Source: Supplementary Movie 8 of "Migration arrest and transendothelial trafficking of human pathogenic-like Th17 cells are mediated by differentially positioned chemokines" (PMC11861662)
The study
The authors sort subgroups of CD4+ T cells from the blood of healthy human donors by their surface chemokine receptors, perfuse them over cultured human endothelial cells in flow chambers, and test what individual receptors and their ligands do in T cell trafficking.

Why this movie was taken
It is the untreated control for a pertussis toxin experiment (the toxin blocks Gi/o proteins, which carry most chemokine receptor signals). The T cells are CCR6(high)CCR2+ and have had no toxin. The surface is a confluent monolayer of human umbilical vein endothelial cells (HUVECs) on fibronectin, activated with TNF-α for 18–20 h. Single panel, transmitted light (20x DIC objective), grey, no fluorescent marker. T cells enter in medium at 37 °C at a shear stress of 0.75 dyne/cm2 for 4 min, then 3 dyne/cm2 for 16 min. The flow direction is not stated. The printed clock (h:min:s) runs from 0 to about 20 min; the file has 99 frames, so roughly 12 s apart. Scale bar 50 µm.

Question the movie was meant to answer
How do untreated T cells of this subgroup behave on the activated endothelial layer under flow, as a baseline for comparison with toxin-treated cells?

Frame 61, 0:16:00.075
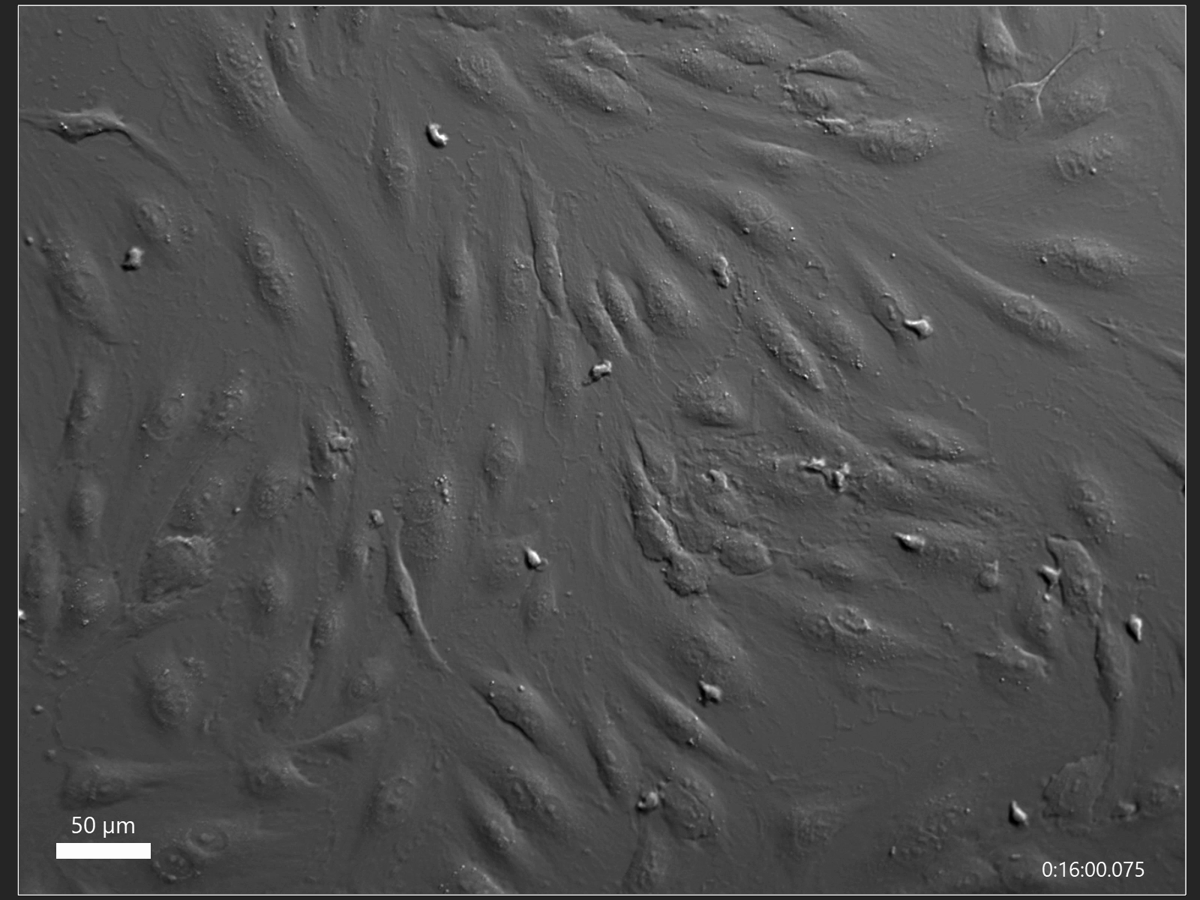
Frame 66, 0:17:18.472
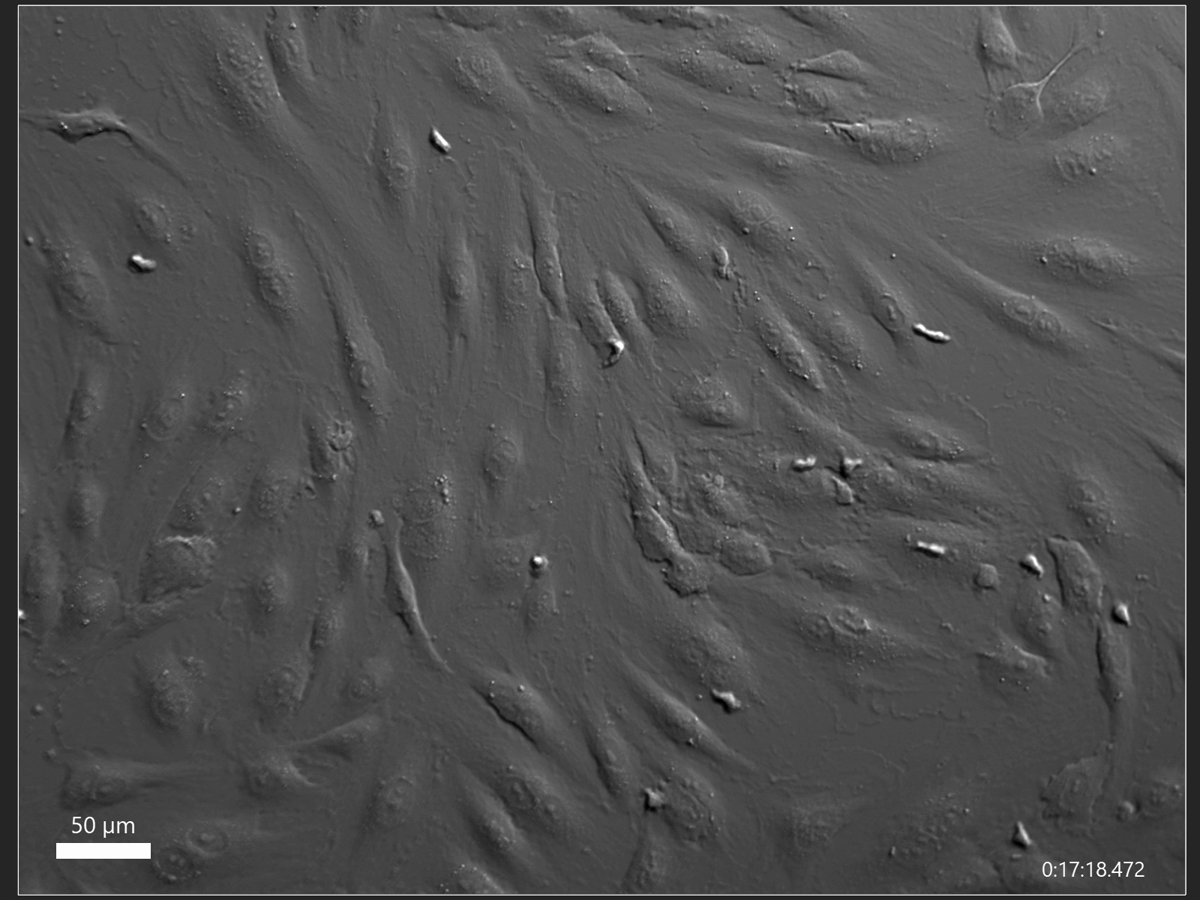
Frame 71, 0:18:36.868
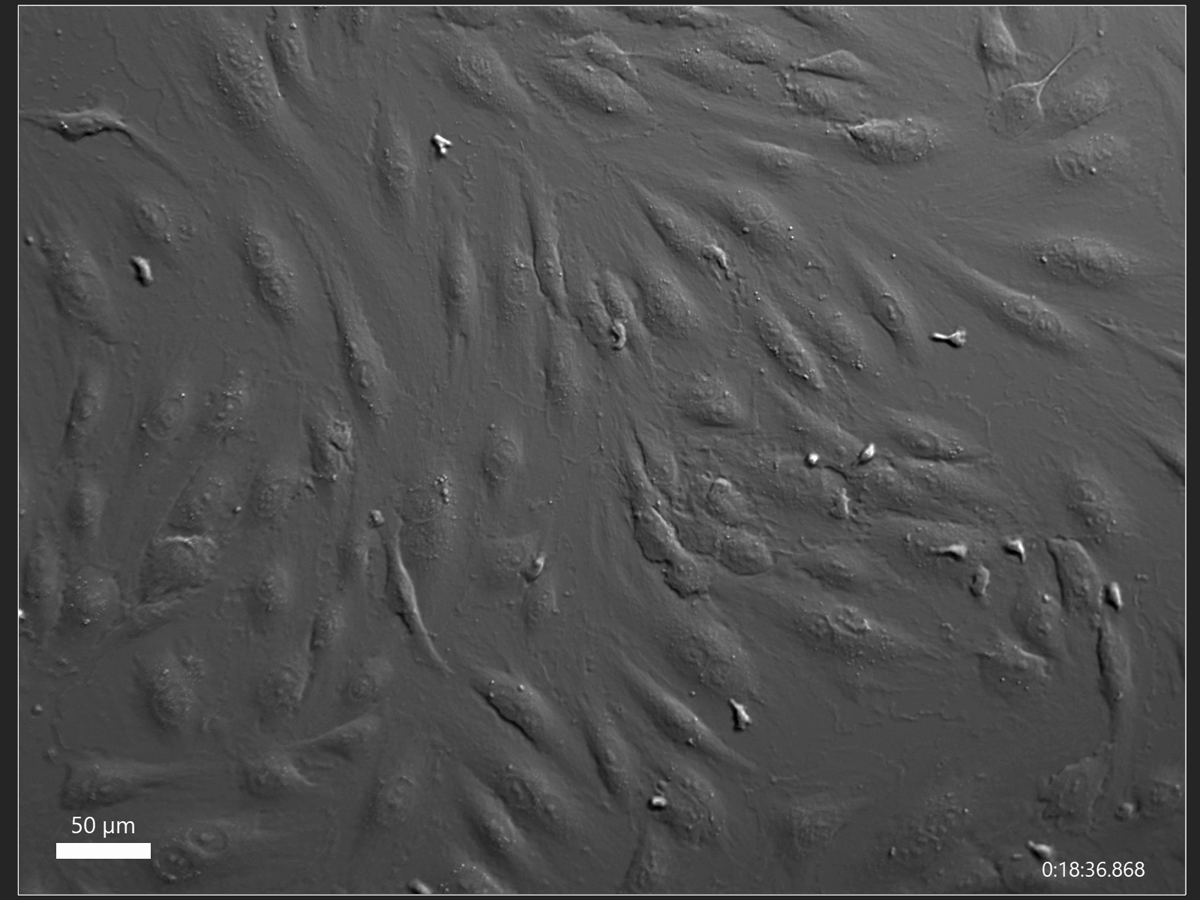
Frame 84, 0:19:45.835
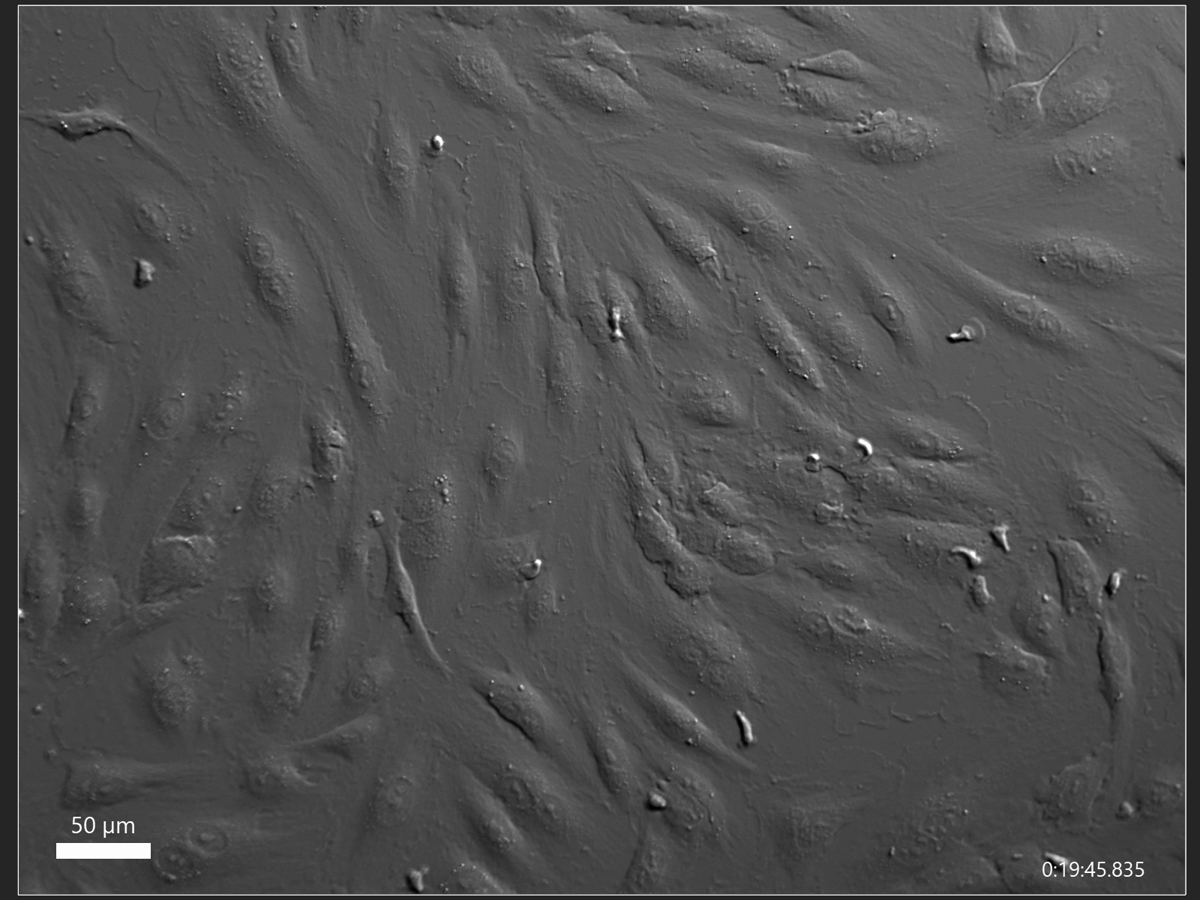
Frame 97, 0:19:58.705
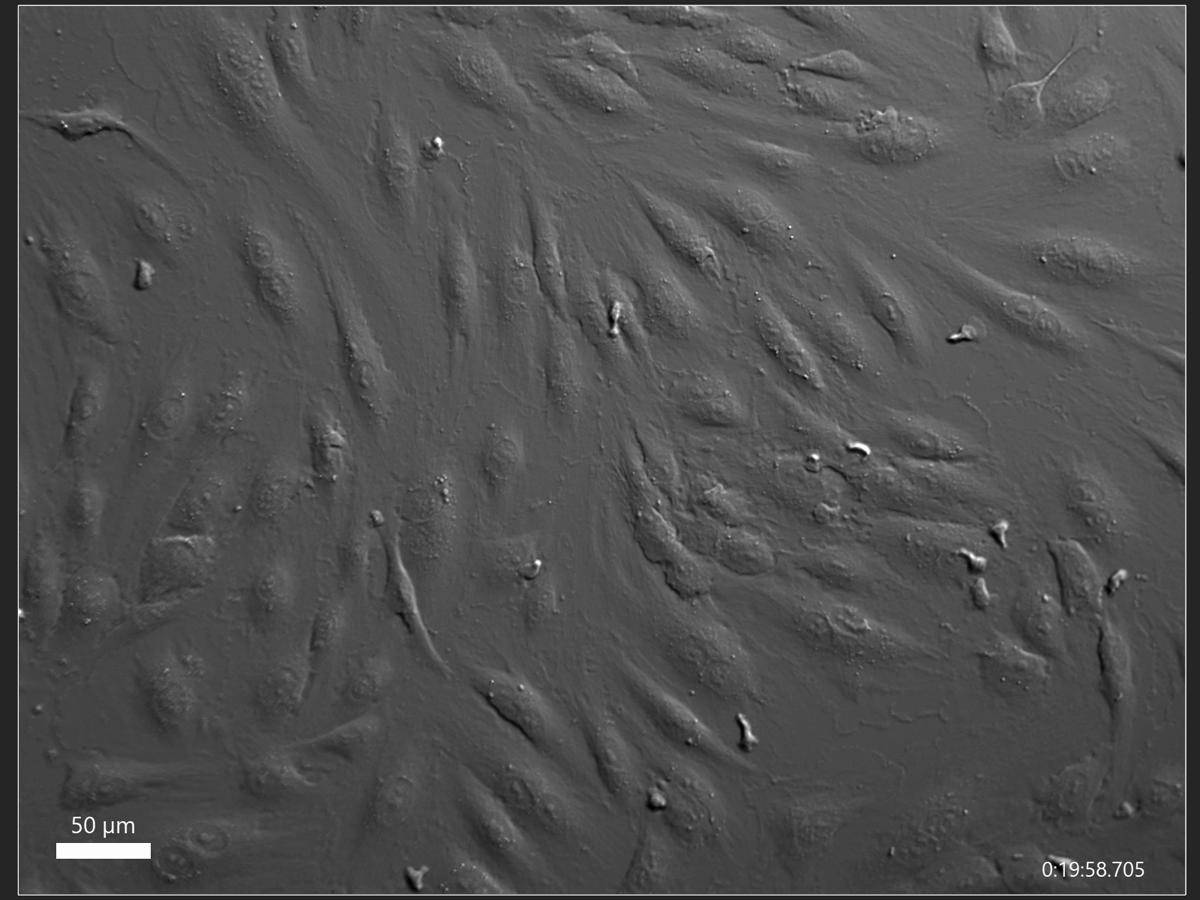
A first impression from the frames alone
A dark curved groove opens among clustered T cells and persists after they separate. Frames: a dark groove or waist appears by about 15:44 where three T cells touch. It is still a dark curve at 19:59, although the refractile cell and the low, star-shaped cell have moved apart (from about 18:05). Established: endothelial openings made by crossing leukocytes usually reseal quickly, and some sites are reused. Inference: this could be an endothelial border or pore held open for over 4 min, a thin membrane bridge between two T cells or between halves of one cell, or the shadow of an endothelial edge lifted by a T cell beneath it. The notes mention the groove when it opens but do not explain why it persists.

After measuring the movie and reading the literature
Dark line marks a changing endothelial cell border
The dark curve left between the T cells is real and lies on an endothelial cell border, but it was visible well before the three cells met, similar borders darken elsewhere in the same field without T cells, and nothing in the movie shows that it is an open hole or that the T cells caused it.

In this control movie, T cells crawl over and under a TNF-activated HUVEC layer. The first reader saw a dark groove open at 15:44 among three touching T cells and stay after they parted.

What cannot be tested comes first: the movie has no junction label or tracer, the T cells hide the site in frames 57-65, and there is one such site. Neither a hole nor its cause can be shown.

The curve is real. It stays on the same endothelial spot through frame 99, about 1.6 µm wide and 14 µm long in its strong part. Its final valley score, -36.9, far exceeds the most extreme 0.1% of random placements (-9.2).

The timing is wrong. It is a plain dark dash by about 8:40, when the three cells are still apart, and about two thirds of the final contrast was present by frame 48. It may not precede all T-cell contact: single T cells were on the site from frame 15 and in 50 of 99 frames, and the weak darkening before that is within the noise range. The clear view after separation is about two minutes, not four.

The line follows a border between two HUVECs. Three other borders darken with no detected T cell within 15 px in any frame. They were chosen because they darken; more widely, 24 of 187 unvisited ridge detections rose more than 1.4-fold, and about 10 of the 22 viewed are plain borders. So darkening without T cells occurs but is not the rule: 64 of 187 weakened, and the median ratio was 0.84. T-cell-visited ridges darkened more often here (22 of 60) but most of those viewed are T-cell outlines; M9 and M10 show little or no excess and M5 a small one.

Some facts favour a T-cell effect. The groove is deeper than the three comparison borders. A round cell fades on it at frames 61-64 and continues as a flat star-shaped cell. Contrast then grows until frame 77 and does not recover. The mostly one-sided dark profile suits a steep edge better than a slot, but that is inference.

The paper counts transmigrated cells and does not analyse borders. Border gaps in TNF-treated HUVECs, their use by neutrophils, and closure over minutes are published. I read this as ordinary border remodelling, with a T-cell contribution possible and untested. Labelled VE-cadherin and a tracer, followed for ten minutes after crossing, would decide.

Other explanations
(1) A border opening made or widened by T cells and not resealed in the movie: about 28%. For: T cells on the site in 50 of 99 frames; a round arrested cell fades on the border at frames 61-64 and continues as a flat star-shaped cell; contrast rises across frames 57-78 and does not recover; the depth is unusual for the field. Against: the line is clear by frames 32-34, before the convergence; comparable borders darken with no T cell detected nearby; no marker of a gap; one-sided profile; no clear excess at visited ridges in M9 (3 of 23 against 28 of 272) or M10 (32 of 120 against 124 of 569); M5 shows a small excess (36 of 80 against 64 of 163), all uncorrected for T-cell outlines. (2) Bridge, tether or process of a T cell: about 3%; it stays when both leave. (3) T-cell shadow, or an edge lifted by a hidden T cell: about 3%; shadow explains the dark shape in frames 58-66, not frames 70-99, when bright T-cell pixels cover 0.09 of the path or less. (4) Focus, drift or contrast artefact: about 1%; drift corrected, ridge counts 67, 69, 61.

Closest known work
Nearest: PMC12454053 (opened, passages): TNF-α makes HUVECs form intercellular gaps and cycling junctional lamellipodia; neutrophils cross at existing VE-cadherin-free gaps, which then reseal. Same: TNF-treated HUVEC borders that change and are then used. Differs: labelled junctions, neutrophils, resealing seen. Left as new: at most one T-cell site with no visible recovery in about 1.9 min, which is not long enough to contradict it. PMC12053001 (opened, passages): closure of a leukocyte gap continues for several minutes. PMC4737874 (opened, passages): neutrophil diapedesis averages 2 min and pores close directly behind the cell. PMC8437435 (opened, passages): crossing under one-sided junctional protrusions. PMC9827561 (opened, passages): transmigration hotspots in vitro. PMC5031128 (opened, passages): review of gap opening and sealing.

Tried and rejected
Noise: rejected for the late line, not for frames 1-13 taken alone. Drift and global contrast: rejected. T-cell tether: rejected. My first claim that the border darkened before any T-cell contact: narrowed, because the pre-contact change is weak and the first T cell arrives at frame 15. My earlier statement that a T cell passed over (884,326): corrected to nearest 16 px. A visited/unvisited association: cannot be used as proof, since most of the viewed visited late ridges in M8 are T-cell outlines and flat transmigrated cells are missed by the brightness mask. Which T cell became which after frame 57 could not be settled.

